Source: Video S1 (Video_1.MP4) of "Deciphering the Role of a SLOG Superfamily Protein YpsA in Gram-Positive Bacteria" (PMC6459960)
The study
The authors examine YpsA, a previously uncharacterised protein of the SLOG superfamily of nucleotide/ligand-binding proteins, in the rod-shaped bacterium Bacillus subtilis and in Staphylococcus aureus. They delete, overproduce, mutate and fluorescently tag it to find out what it does.

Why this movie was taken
It is part of the description of tagged YpsA in live cells. Strain GG83 is B. subtilis PY79, otherwise wild type, carrying an IPTG-inducible ypsA-gfp at the amyE locus. It is imaged with inducer, so YpsA-GFP is made above its native level. Single panel: DIC (gray) shows the cells and GFP (green) reports YpsA-GFP. For time-lapse work, cells sat under an LB agarose pad, and 5 planes 200 nm apart were taken and deconvolved. Images are 1 min apart for 10 min, with the time printed at lower left. White arrows were added by the authors to mark places of interest. No scale bar is given for the movie.

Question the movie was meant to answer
How is YpsA-GFP distributed inside the cells, and does that distribution change or stay the same over minutes?

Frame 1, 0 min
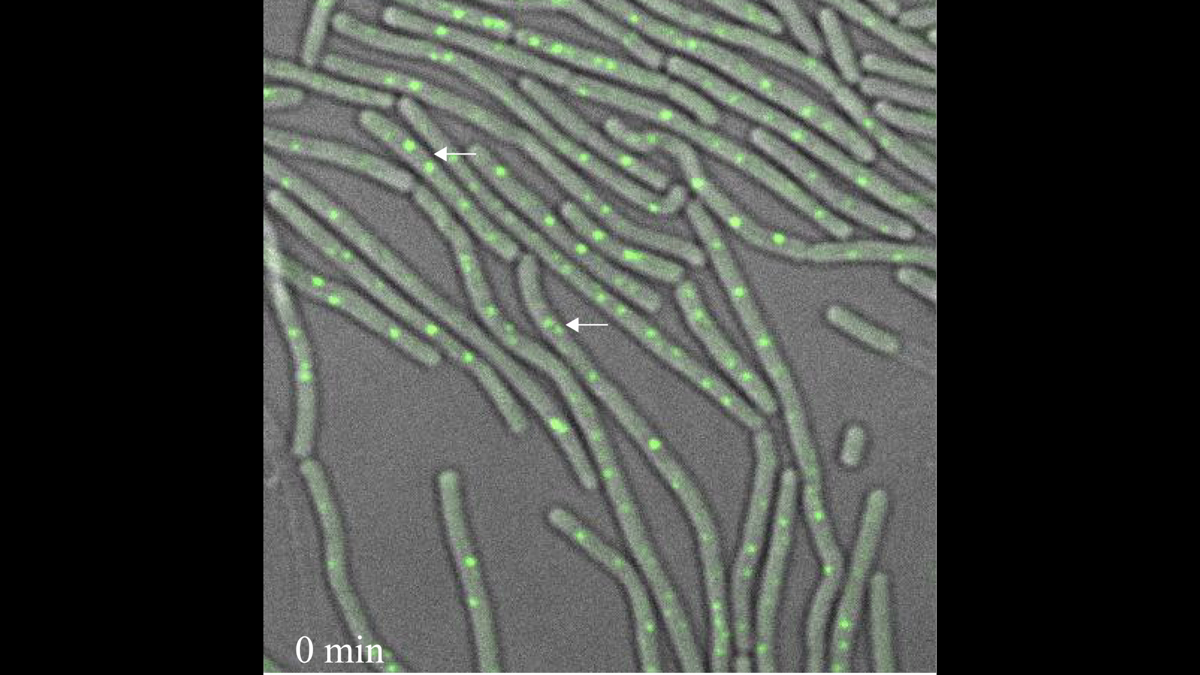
Bacillus subtilis grows as a rod that elongates along its side walls and divides at mid-cell, where the FtsZ ring directs the building of a septum. Into these otherwise wild-type cells the inducer adds extra YpsA as a GFP fusion, on top of the native protein. SLOG-family proteins have a Rossmann-like fold thought to bind nucleotide-type ligands, but YpsA's own ligand and task are not settled. The movie asks whether its assemblies are fixed at particular sites or are exchanging and moving.

At the start, YpsA-GFP is already split between a faint pool throughout the cytoplasm and compact foci, usually several per cell, scattered along the cell length rather than reserved for the poles. Foci differ in brightness, and some lie close together, as at the lower arrow, which could mean fusion, splitting or chance proximity. Several short cells have no evident focus, so assembly probably depends on how much protein each cell makes or on its physiological state.

Many cells are very long, with few obvious constrictions. This fits impaired division under excess YpsA, but chained cells with septa unresolved by DIC could look similar, as no membrane is stained. One frame cannot show whether the foci move.

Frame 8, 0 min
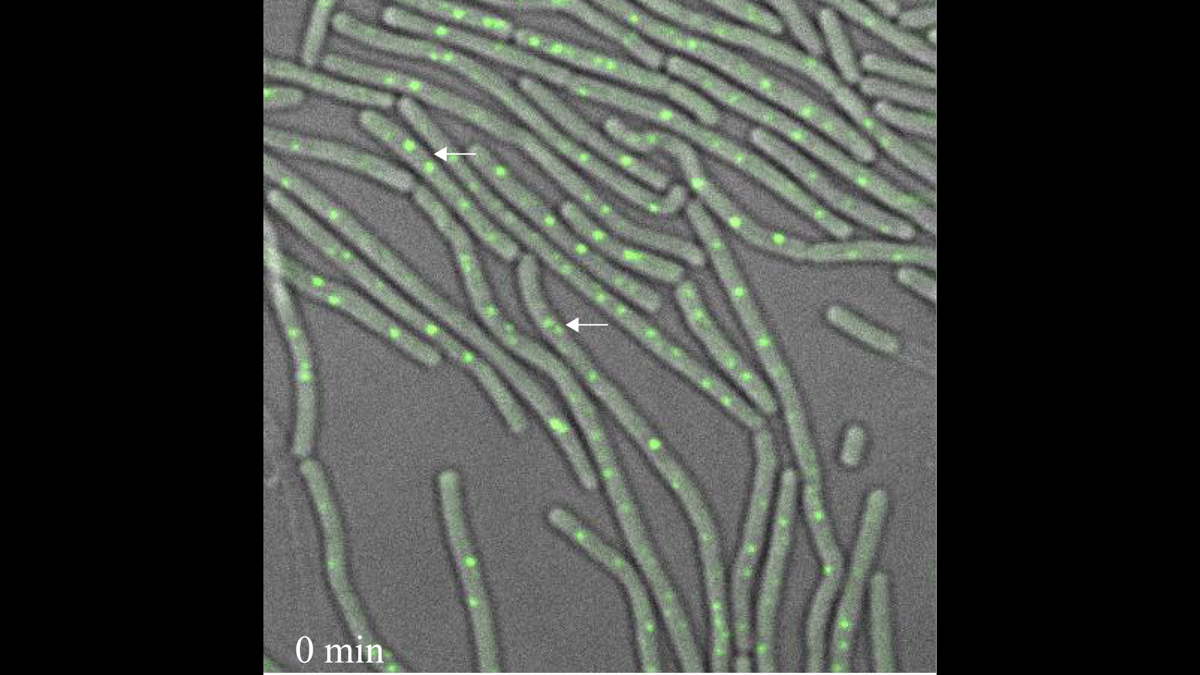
The cells and their YpsA-GFP foci show no change, because no biological time has passed: the clock still reads 0 min and this is the same exposure held on screen. The matching positions of the foci, including the pairs at both arrows, are therefore not evidence that the assemblies are stable.

The first real test comes at 1 min. Free GFP diffuses at roughly 10 to 15 µm²/s in E. coli cytoplasm (PMC9810338), so it would cross a normal-length rod in under a second and should spread through filaments as long as these in seconds. The faint diffuse pool should therefore look the same from minute to minute even though its molecules are mixing constantly. Foci are larger and should move more slowly. If they are anchored, they should keep their spacing within each cell; if they drift, or lose and gain subunits, their spacing or brightness should change by more than growth over a minute can explain.

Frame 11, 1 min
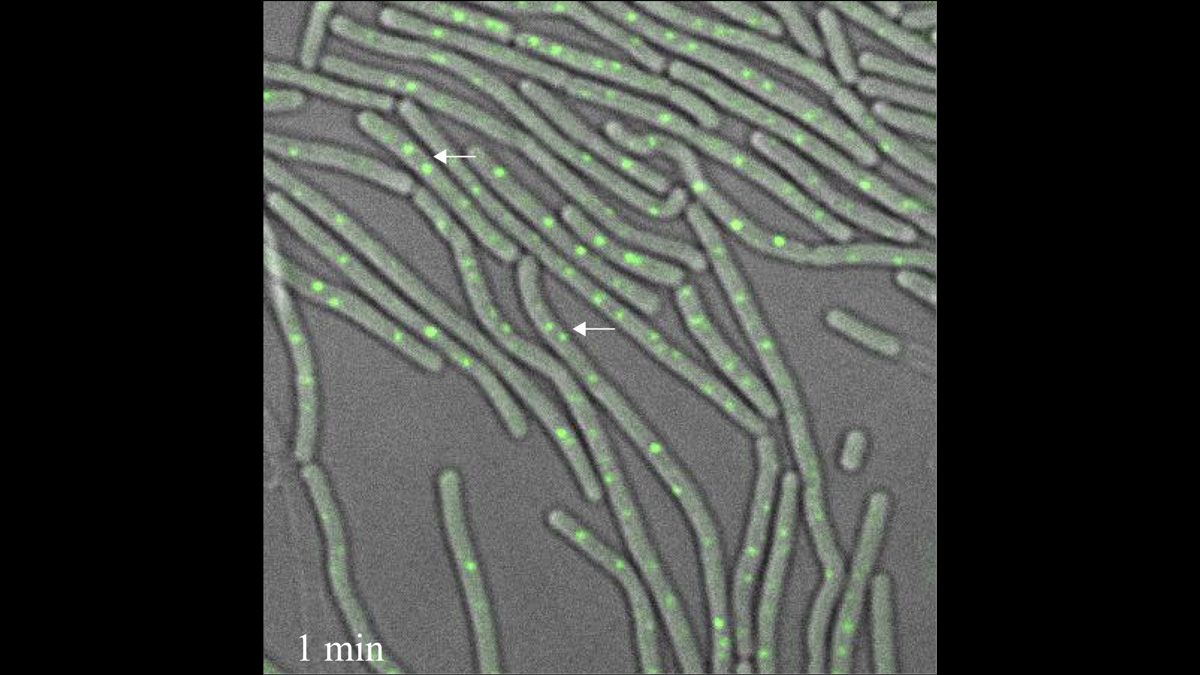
YpsA-GFP sits in assemblies of mixed stability: many foci hold their place over this minute while others move, fade or brighten. The three bright foci in the bent cell keep nearly the same spacing, as does the pair at the upper arrow. At the lower arrow, two nearly touching foci move apart to roughly two-thirds of a cell width, far more than a minute of cell elongation could produce. Either one focus moved along the cell or the protein was redistributed between assemblies. The opposite happens in a long cell at the far left, where two close foci give way to one brighter focus lying between their old positions. They may have fused, or may simply lie too close to be told apart.

In the isolated long rod one of two foci dims to a faint spot while its neighbour stays bright, and in another long cell near the lone rods two foci dim strongly. Uniform bleaching would not change foci so unequally within one cell. Subunit exchange with the cytoplasmic pool could, but so could a focus shifting in depth, and the movie does not separate them. Large foci may persist because they bind more subunits or are confined by the nucleoid; neither is tested here.

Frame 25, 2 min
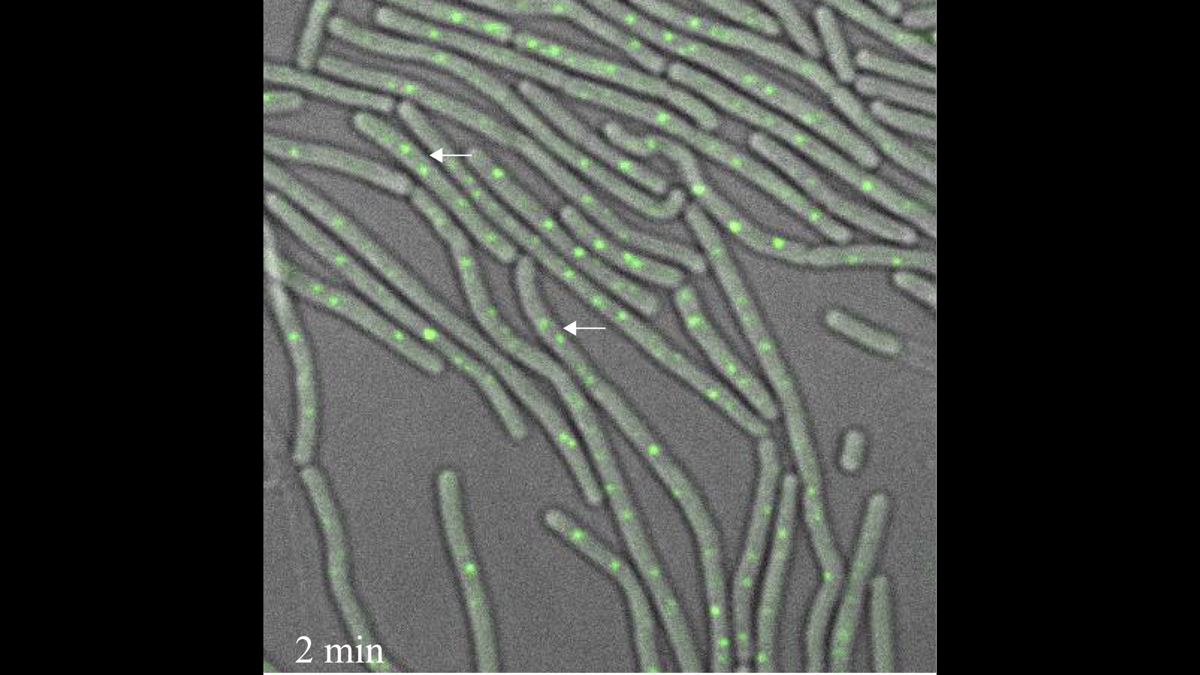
YpsA-GFP assemblies keep the mixed behaviour of the first minute, and some visibly travel. Near the far end of the long cell at the lower arrow, two neighbouring foci move clearly apart, by roughly half a cell width, while another bright focus in that cell barely shifts. The cells lengthen by well under one percent per minute, which would hardly change so short a gap, so the assembly itself probably diffused within the cell. The arrowed pair separates only slightly more and one member becomes fainter. In another long cell a compact focus becomes a close doublet, from splitting or from parts that were previously unresolved.

The bent cell's three foci and the upper-arrow pair keep their spacing, so mobility differs between assemblies. At the far left, the single focus that replaced a pair stays single. Many foci dim, including the upper pair, while a few of the brightest hold. Bleaching or a slight focal change may contribute to this broad loss, so dimming alone is weak evidence for subunit exchange. The isolated rod's dimmed focus remains a faint spot in the same place.

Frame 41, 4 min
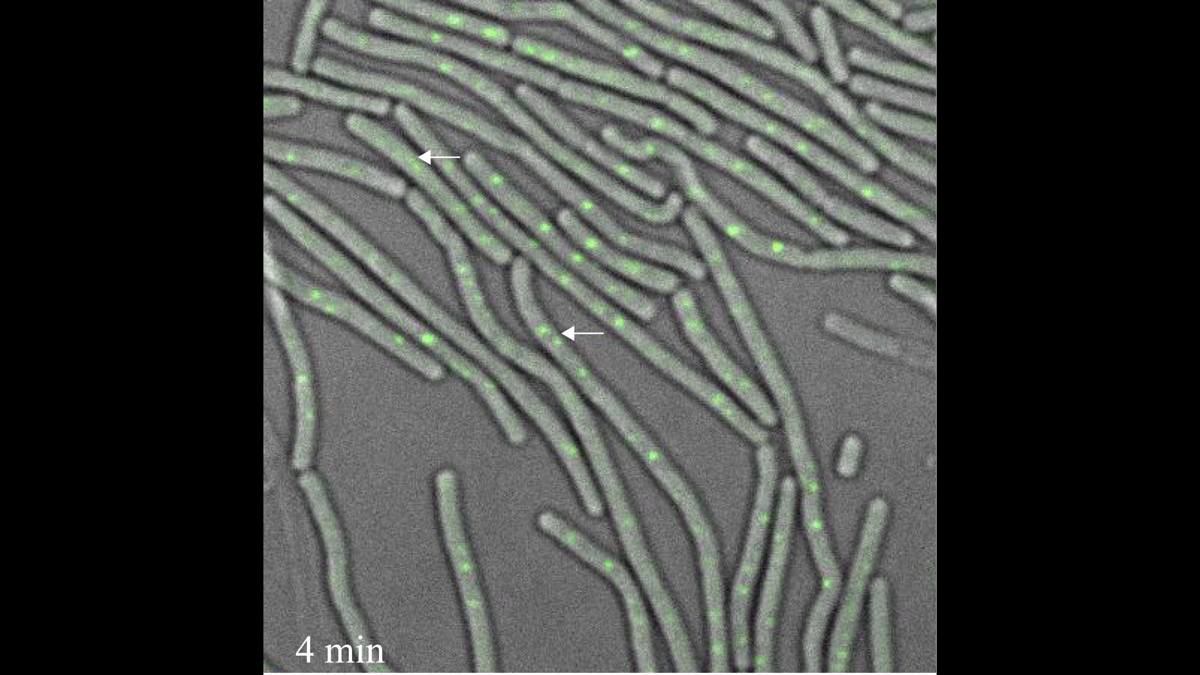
The solitary rod, which never held a focus, appears to be lysing. Its diffuse YpsA-GFP drops to near zero, mostly between 3 and 4 min, and its body loses contrast, while the tiny cell nearby keeps most of its signal and a crisp outline. Bleaching or a focal change should affect both cells alike, so the envelope probably failed and released soluble protein. A faint empty outline has abutted this rod since the start and may be an earlier casualty. In E. coli, burst cells likewise leave cell-shaped ghosts (PMC3869158).

In the living cells, foci dim broadly. The upper-arrow pair draws closer by 3 min, then only one dim focus remains at 4 min. Simple fusion should give one brighter focus, so dispersal or movement out of focus is more likely. The first of the bent cell's three foci dims by more than half in the last minute without moving, while the other two hold. A stronger DIC contrast across the field suggests that the focal plane has shifted, so this loss need not be disassembly.

Signal also rises locally. The isolated rod's faint second focus brightens, as do foci toward the end of the long cell beside the lone short rod. Bleaching cannot cause these gains; exchange with the pool or movement in depth could. The lower-arrow pair narrows a little but does not merge. Division is not evident.

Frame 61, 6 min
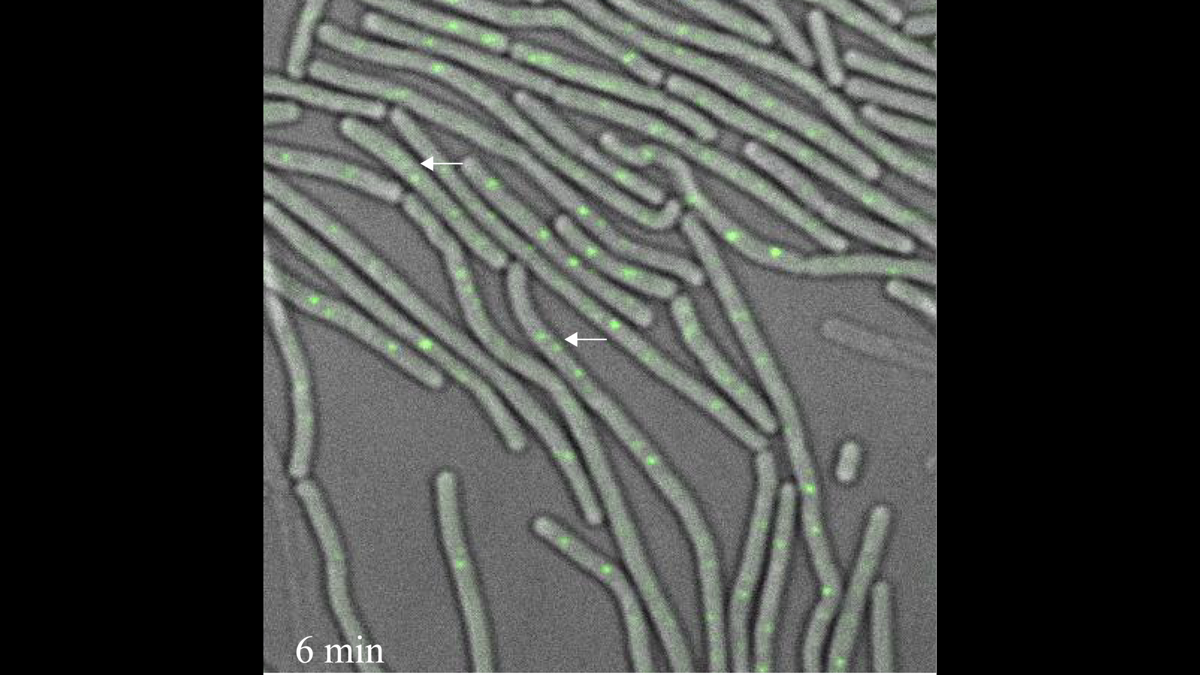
YpsA-GFP foci keep changing brightness and position, and some faded ones return. At the upper arrow, the one dim focus left at 4 min is still there at 5 and 6 min, slightly more distinct at 5 min. This persistence argues against complete dispersal of the pair, though its partner is not resolved.

The lower-arrow pair closes to a near-touching doublet at 5 min, then separates to about its former spacing at 6 min. Cell elongation cannot produce this reversal, so the foci probably jiggle locally without lasting fusion, though redistribution between neighbouring assemblies is possible.

The isolated rod now loses its second focus. In the long cell near the lone short rod, one focus brightens while its neighbour dims, which fits protein passing between them but does not prove it. The bent cell's first focus partly recovers, while its two brightest members hold throughout. Dimming elsewhere, especially among the crowded cells, may include bleaching or focal drift.

The solitary rod has no measurable YpsA-GFP left by 6 min, and its DIC contrast has sunk further while its outline keeps its shape and place. This fits a lysed cell whose remaining contents leak away from a persisting wall.

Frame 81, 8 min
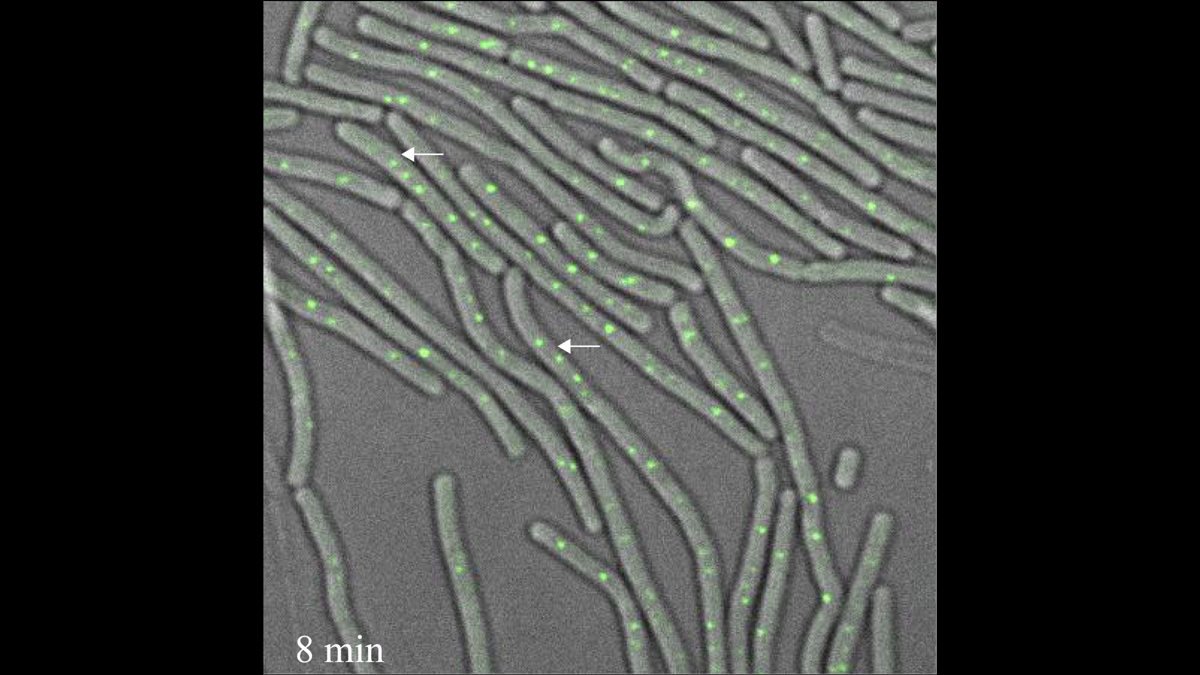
YpsA-GFP assemblies keep moving locally, and many that seemed to dissolve were probably still there. Signal in most foci is weak through 7 min, then distinct foci appear together at 8 min in nearly every long cell, including a row in the cell at the upper arrow and a doublet in the crowded cells where there was only a faint patch. About one and a half times as many foci stand out at 8 min as at 7 min, yet the total cell signal hardly changes, and the upper-arrow row was already faintly present. Independent assembly should not be so synchronous. A focal plane returning toward its original depth is the simpler explanation, as the DIC contrast of the cells also moves back toward its earlier level. Exchange with the cytoplasmic pool remains possible but is not needed for this change.

Motion is better supported. At the lower arrow, the second focus shifts away from the first toward the third, while those two keep their separation. Growth would stretch both gaps, so this assembly probably diffuses within a confined stretch of the cell. At the far left, two close foci are again resolved where one had stood, so any earlier fusion was either undone or only apparent. By contrast, the bent cell's two brightest foci and the three beside the lone short rod keep nearly the same spacing.

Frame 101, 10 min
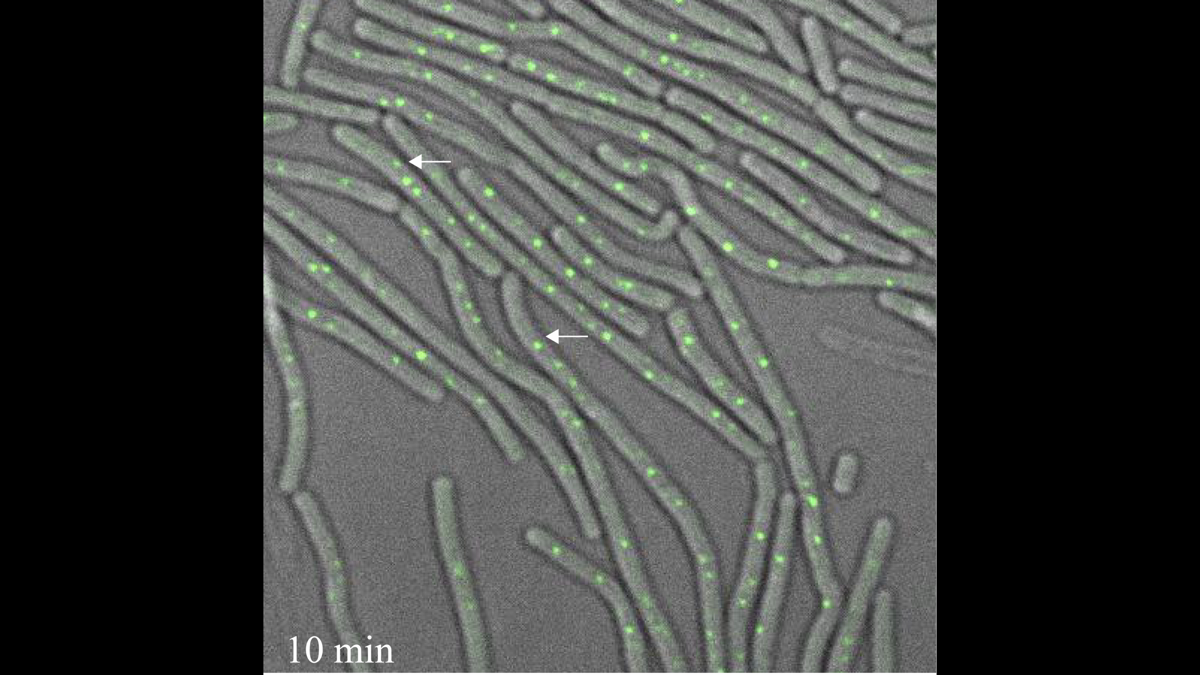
YpsA-GFP ends the ten minutes as it began, in foci scattered along the cells, with no collective shift to mid-cell or the poles. Individual assemblies still rearrange within that pattern. At the upper arrow the second focus nearly touches the third at 9 min, then parts from it slightly by 10 min, while the first fades and returns. Uniform elongation cannot produce this approach and retreat. In the long cell at the far left, two foci end closer together and still resolved. Both fit short-range motion in a confined stretch of the cell.

In the lower-arrow cell, one focus of a distal pair fades by 9 min, and a focus on its partner's far side, already faint at 8 min, brightens by 10 min. No passing of one focus by another is needed; movement in depth or exchange through the diffuse pool could each explain the change. Further along the same cell, a close pair stays resolved through both minutes.

The bent cell's brightest two and the three beside the lone short rod persist, perhaps because they are larger or tethered. Foci of this strain have been reported to associate with the nucleoid (PMC7376506), which could restrict their range, but DNA is not stained here. No division is evident, so the movie does not show how the foci relate to septation.

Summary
Induced YpsA-GFP is divided between a dilute cytoplasmic pool and compact assemblies, usually several per long cell and scattered along its length. At 1 min the nearly touching foci at the lower arrow separate, a far-left pair becomes a single brighter focus, and the bent cell's three foci hold their spacing. The upper-arrow pair closes to about two-thirds of its first spacing by 3 min. From about 3 to 7 min many foci weaken. At 8 min foci reappear together across the cells while total signal barely changes, so much of that loss was probably focal drift, on top of a gradual decline that fits bleaching. Between 8 and 10 min individual foci still shift relative to their neighbours, as in the row at the upper arrow. Measured cells lengthen by only about 2 to 7 percent over ten minutes, so growth cannot explain these shifts. They fit short-range diffusion within the cell, though exchange between assemblies could mimic some of them. The solitary rod loses its diffuse YpsA-GFP, mostly between 3 and 4 min, and fades to a ghost, most likely by lysis. No cell visibly completes division, and the foci never collect at mid-cell or the poles.

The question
YpsA-GFP forms multiple discrete foci over a faint diffuse background. That overall pattern lasts ten minutes, while individual foci reposition locally. The movie answers the distribution part clearly (0, 1, 8 and 10 min) and the dynamics part only partly. Movement is best supported at the lower arrow, where foci separate by 1 min, nearly touch again at 5 min and then part, and at the upper arrow, where the pair closes between 2 and 3 min and the later row rearranges from 8 to 10 min. Persistence is clearest in the bent cell. True assembly, dissolution and subunit exchange remain unproven, because focus varied and one-minute sampling cannot track each focus with certainty. The protein is also overproduced, so native YpsA may behave differently.

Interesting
1. Close YpsA foci behave in two ways. The lower-arrow pair nearly touches at 5 min and parts again, while a far-left pair reads as one brighter focus from 1 to 3 min and as two again at 8 min. Either foci can fuse and split, or they only overlap and stay distinct, perhaps held by the nucleoid, with which foci of this strain reportedly associate (PMC7376506). Confidence in either is low. Second-scale tracking, photobleaching of single foci and a DNA stain would test this.

2. A solitary rod without an evident focus loses its diffuse GFP mostly between 3 and 4 min, and its DIC contrast more slowly, while the tiny cell nearby stays crisp. A faint empty outline abuts it from the start. Lysis is the best reading, with fairly high confidence, because lifting out of focus would blur the outline rather than empty it in place. One cell cannot tie this to YpsA; propidium iodide and an uninduced control would help.

3. Long cells usually carry foci, while several short cells have none. In later work on this strain, inducer raised mean cell length from about 3 to 9 µm, and three mutants that do not cause filamentation also form foci poorly (PMC7376506). That supports a link between assembly and blocked division, but here longer cells may simply hold more protein. Inducer titration with membrane staining and FtsZ imaging would test it.

